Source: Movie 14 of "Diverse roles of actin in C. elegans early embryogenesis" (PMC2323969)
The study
The authors deplete actin, polarity proteins and actin regulators by RNAi in Caenorhabditis elegans, and film filamentous actin (F-actin) in living early embryos to learn how it is organised and what it does.

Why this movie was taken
It goes with the part of the study on F-actin structures in the cytoplasm and near the cortex. It shows one embryo of the GFP::MOE strain, with no RNAi treatment mentioned. GFP is fused to the F-actin-binding domain of Drosophila Moesin and expressed from the pie-1 promoter; it decorates actin filaments, so brighter signal (shown in grey) means more F-actin. Single panel, 57 frames. The embryo is probably at the one-cell stage, but the caption does not say so. For this kind of recording the paper describes confocal stacks of 8 planes, 1 µm apart, through the top half of the embryo; a related figure uses maximum projections every 6 s. Whether this movie uses the same settings is not stated. No clock, scale bar or orientation label is visible in the supplied frames.

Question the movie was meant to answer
What F-actin-rich structures can be seen inside the embryo and near its cortex, and how do they behave over time?

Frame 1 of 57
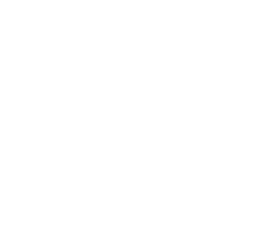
The system is an early C. elegans embryo, probably at the one-cell stage, viewed through its actin cytoskeleton. GFP::MOE binds actin filaments, so local brightness reports F-actin; the even cytoplasmic haze is probably mostly unbound or diffusely bound probe. In zygotes generally, most F-actin lies in a thin cortex beneath the membrane, where with myosin it drives ruffling, polarising flow and cytokinesis. Actin can also assemble on internal membranes or particles, sometimes as comet tails whose polymerisation pushes a cargo. The movie asks which such structures exist here and whether they persist, move or remodel.

At this moment the embryo is undivided in the imaged region, with no furrow, no dense cap of F-actin and only weak, patchy cortical signal. Its filaments are instead concentrated in two assemblies toward the same end. One is compact and intense, with a fainter F-actin streak between it and the nearby cortex; the other is looser, with a bright core and smaller wisps and patches around it, which suggests a branched or bundled network. A faint streak lies just outside the embryo at this end. The study's untreated embryo shows a similar streak outside its anterior pole, so this is probably polar-body material and this end is probably anterior. If these images are projections, depth is uncertain, and one frame cannot show whether either assembly moves.

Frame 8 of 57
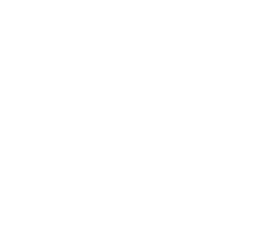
The embryo is turning over its internal F-actin quickly, with one assembly dispersing while another grows and condenses. The compact focus fades steadily and is almost gone by frame 7, and the streak linking it to the cortex dwindles to a small cortical spot. Meanwhile the looser assembly loses most of its wisps and becomes an intense, compact body, brightening sharply around frames 5 and 6. Its total signal relative to the cytoplasm more than doubles by frame 8, so gathering the existing filaments together, perhaps by myosin or crosslinkers, is not enough; new polymerisation probably adds to it, unless material enters from another depth.

Two fainter F-actin foci also emerge deep in the cytoplasm, away from the cortex, and persist over several frames. They are probably new sites of assembly, perhaps on vesicles or other membranes, although entry from another depth would look similar. Small cortical puncta appear toward the end bearing the bright body.

This fading makes a stable polar body an unlikely identity for the first focus. Neither original assembly travels far, so nothing yet shows comet-like propulsion.

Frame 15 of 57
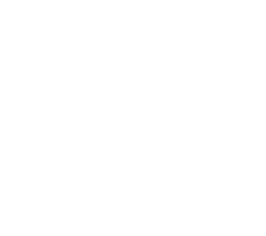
The embryo is now assembling F-actin at several cytoplasmic sites, and some structures have become comet-like. Of the two deep foci, one is gone and the other dim by frame 9. From frame 10 a streak forms beside the surviving site and resolves into two foci by frame 12. One fades by frame 14, while the other brightens and stretches, ending as a bright head with a fainter, broken trail. A new focus near the upper cortex (frame 11) lengthens into a streak whose brighter end lies deeper in the cytoplasm and shifts inward by about 5% of the embryo's length. Another deep focus brightens, stretches by frame 14 and opens into a dim, bent arc by frame 15.

This supports the comet idea, which the earlier interval could not. Probably filaments nucleate on a vesicle or other particle and push it, perhaps through Arp2/3, while older filaments disassemble in the tail. No cargo is labelled, and movement through depth could also alter these shapes.

The bright body grows into a larger, lobed mass, and by frame 15 a lobe extends from it into the cytoplasm. The body itself barely travels, so net F-actin accumulation is not the same as propulsion.

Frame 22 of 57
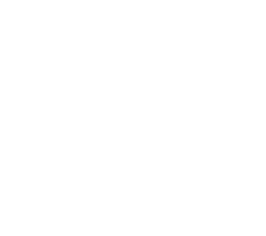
The embryo's large F-actin mass launches a comet. Its lobe grows into a streak through frame 17. By frame 19 the streak has left the mass and is bending away, and it then travels along a curve toward the nearby cortex, shortening as its rear fades and leaving a compact, still-intense body behind. Its tip advances by about 4% of the embryo's length between frames 17 and 18, but only 1 to 2% per frame afterwards. This is what tip assembly with disassembly of older filaments would produce: the network probably nucleates on a particle, pushes it, and is severed behind it, perhaps by cofilin. The persistent body could be a source of further particles or a separate assembly site, since no cargo is marked.

A second focus brightens beside the cortex by frame 17, then dims and trails a thin streak by frame 22. The deep comet curls into a hook in frame 17; streaks there keep changing direction, but their identities are uncertain. The upper cortical comet turns sideways in frame 17, leaving its old tail to fade behind it, then heads back toward the cortex and is gone by frame 20. Motion through depth remains possible, yet such curved paths favour active propulsion over simple drift.

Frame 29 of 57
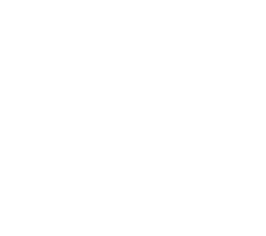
The embryo launches a new comet from its cortex while an earlier one stalls. F-actin puncta appear at the upper cortex in frames 23 and 24, close to where an earlier comet arose in frame 11, so this patch of cortex may be a favoured launch site. One punctum lengthens into a streak by frame 25, turns sharply in frame 26, and by frame 28 has run well into the cytoplasm with its rear fading. It bends into a dimmer hook by frame 29. Since it survived the turn in frame 26, the hook is more likely another change of heading than a failed push, though a turn in depth could look similar.

The comet launched from the bright body edges toward the cortex, then stops by about frame 25, dimming and shortening. Perhaps cortex or membrane blocks its cargo while assembly declines. The parent body enlarges again through frames 23 and 24, then loses about two-thirds of its signal as it becomes compact by frame 28; a separate focus beside it becomes a bent streak that barely travels. The deep streaks break up and nearly vanish, so sites of assembly shift rather than growing together. The faint streak just outside this end does not change, as inert polar-body material might not.

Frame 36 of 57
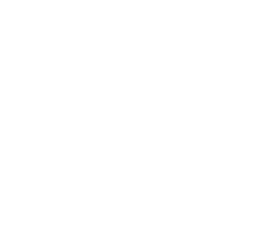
The embryo replaces its F-actin comets in quick succession, disassembling those near the bright body while starting others across the cytoplasm. The stalled cortical comet and the bent streak beside the body both fade by frame 33. Near the opposite end, a spot at frame 31 opens into a bent arc by frame 33 and is almost gone by frame 35. Two deep foci there become short streaks, then vanish just as briefly. Such short lives suggest that nucleation on each particle is transient and that severing soon removes its tail, though loss through depth could contribute.

The upper comet runs on from its hook: it straightens and moves inward, contracts by frame 33, then probably re-forms as a streak heading partly back, so its drive seems to be redirected.

The bright body first regains F-actin, its signal doubling between frames 29 and 32. It then loosens and dims in frames 34 and 35 and partly recondenses closer to the cortex, with a faint streak beside it. It outlasts every comet around it while its content rises and falls, so its F-actin is probably continually renewed.

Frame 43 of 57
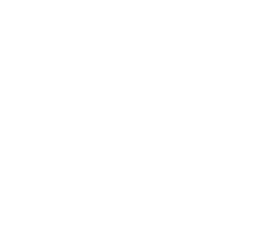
The embryo launches several F-actin comets, and one shows the mechanism more directly: its head advances while older filaments stay put and disassemble. A deep focus brightens in place through frame 39, then apparently leaves as a streak by frame 41. In frame 42 its head turns sharply, while the earlier stretch fades without moving; by frame 43 that stretch is gone and the head has turned again. Bends like these probably trace the particle's route. The tail lasts only about two frames, which fits rapid severing, though no cargo is visible.

A second comet apparently starts from a focus near the lower cortex, curves, then runs roughly parallel to the cortex, away from the bright body, with its brighter end leading.

The old upper comet loops round through frame 41 and appears to head back toward the cortex, ending as a faint streak by frame 43. The two brighter streaks beside it are probably new comets rather than its fragments: one follows a separate focus seen in frame 41, the other grows inward from a cortical punctum in frame 42, again near the earlier upper launch site. Another deep focus persists and dims without launching, so assembly alone does not ensure movement. The bright body shrinks but persists.

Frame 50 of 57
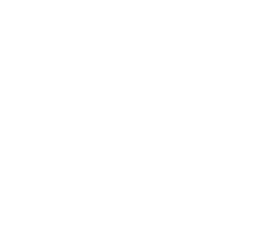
The embryo drives its F-actin comets along separate routes, and they end differently. Two upper streaks lengthen inward with bright heads leading, then part: one turns toward the nearby end and the other heads deeper, toward the opposite end. The first head then covers about 5% of the embryo's length per frame. It turns again by frame 48, and its bend stays in place while the head reaches the cortex. This supports a moving nucleator that leaves filaments along its track. The second head stops after frame 48, but its tail shortens from the rear, so disassembly continues without forward travel, probably because severing now outpaces assembly.

The deep comet contracts to a slow-moving spot that breaks up by frame 50; the lower cortical comet fades within a few frames. A new cortical spot appears at frame 48 and extends into a streak along the cortex, perhaps guided by the membrane. The bright body loses about half its signal relative to the cytoplasm, more than bleaching of the whole embryo would explain, yet it persists, so its F-actin is not fixed in amount. Unlabelled cargo and motion in depth still limit these identities.

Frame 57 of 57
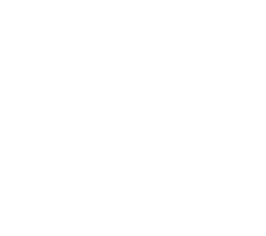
The embryo clears most of its F-actin comets while one new comet runs through an almost complete life cycle beside the bright body. The streak along the cortex runs a little farther in frame 51, then it and the deep streaks fade by about frame 53. Bleaching alone cannot explain this, because a dim focus near the bright body intensifies and by frame 53 has lengthened into a streak, when its F-actin signal peaks. It bends at its inner end by frame 55, then becomes a dim hook and finally a faint patch. The stretch nearest the cortex disappears first and the remaining F-actin lies around the turn, which again fits a moving nucleator followed by severing of older filaments.

The bright body is dimmest as this neighbour peaks, then brightens again as it decays, its signal more than tripling by frame 57. They may compete for actin or nucleators, but the body was already dimming before the neighbour appeared, so one such exchange is weak evidence. The body remains near the same end throughout, while comets form and vanish with no cleavage furrow visible. What the comets carry, if anything, remains unknown.

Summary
This early embryo, probably one-cell, keeps remodelling its internal F-actin without any cleavage furrow appearing. It also lacks the ruffling and anterior F-actin cap seen in the study's untreated embryo around pseudocleavage, so it may be earlier, perhaps in meiosis, although focal depth could differ. The movie shows no clock, so times are frames; the 6 s interval of a related figure would give about 5.6 minutes, but that is a guess. By frame 8 one initial assembly had dispersed while the other grew and condensed into a bright body near one end. Measured against the cytoplasm, whose haze fades by about half, this body peaked near frame 16, rose and fell several times, was dimmest at frame 53 and recovered by frame 57. From about frame 10, other F-actin foci lengthened into comets, in deep cytoplasm, beside the cortex and from the bright body (frames 15–22). The faster heads covered about 5% of the embryo's length per frame along curved or sharply bent paths. Their tails faded within a few frames, though one upper comet can probably be followed from frame 25 to about frame 43. Probably a particle nucleates filaments, is pushed by their growth, and leaves a tail that is soon disassembled, as known for Arp2/3-driven comets in other systems [PMC3281059]. Neither cargo nor nucleator is labelled here.

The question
The movie answers the question partly. It clearly shows short-lived cytoplasmic foci (frame 8), comet-like streaks with brighter heads (frames 15, 25–29 and 41–50), streaks starting at or running along the cortex (frames 11–15, 23–27, 42–44 and 48–51), small cortical puncta, and one persistent body near an end (throughout). Foci may brighten and fade in place, or extend, move, turn, double back and disperse. Frames 41–43 are the best evidence that heads advance while older filaments stay put. The movie does not identify cargo, nucleators or function, and the study's arx-1(RNAi) movie starts at a later, furrowing stage, so it does not test Arp2/3 dependence at a matched stage. Stage and axis are unmarked, and motion through depth could mimic some appearances, losses and turns.

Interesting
1. The comet head turned sharply while its earlier tail stayed in place and faded (frames 41–43; similar at 48). This could mean tails are anchored in a cytoplasmic meshwork, with filament age setting their loss. I am fairly confident of the pattern, less of the cause. Photobleaching marks on tails and partial cofilin depletion would test it.

2. One F-actin body outlasted every comet, repeatedly gained and lost signal, and apparently launched one comet (frames 15–22). A streak just outside that end resembles one outside the anterior pole in the untreated embryo and is probably polar-body material. That favours a link to the meiotic site over sperm-derived material, since paternal mitochondria and DNA gather at the future posterior end during meiosis [PMC8290264]. Persistence is clear, identity is speculative. Labelling DNA, membranes, sperm mitochondria and ARX-2 (Arp2), with FRAP, would test identity and renewal.

3. Comets arose three times from nearly the same upper patch of cortex (frames 11, 23–25 and 42–43), within about 5% of the embryo's length. The cortex may hold lasting nucleation sites, or this may be chance. Elsewhere a comet stalled and faded beside the cortex (frames 22–33), and another streak extended along it (frames 48–51), so the cortex may also block or guide cargo. Confidence is low, with few examples. Faster volumetric imaging with a membrane marker and tracking of many comets would test this.

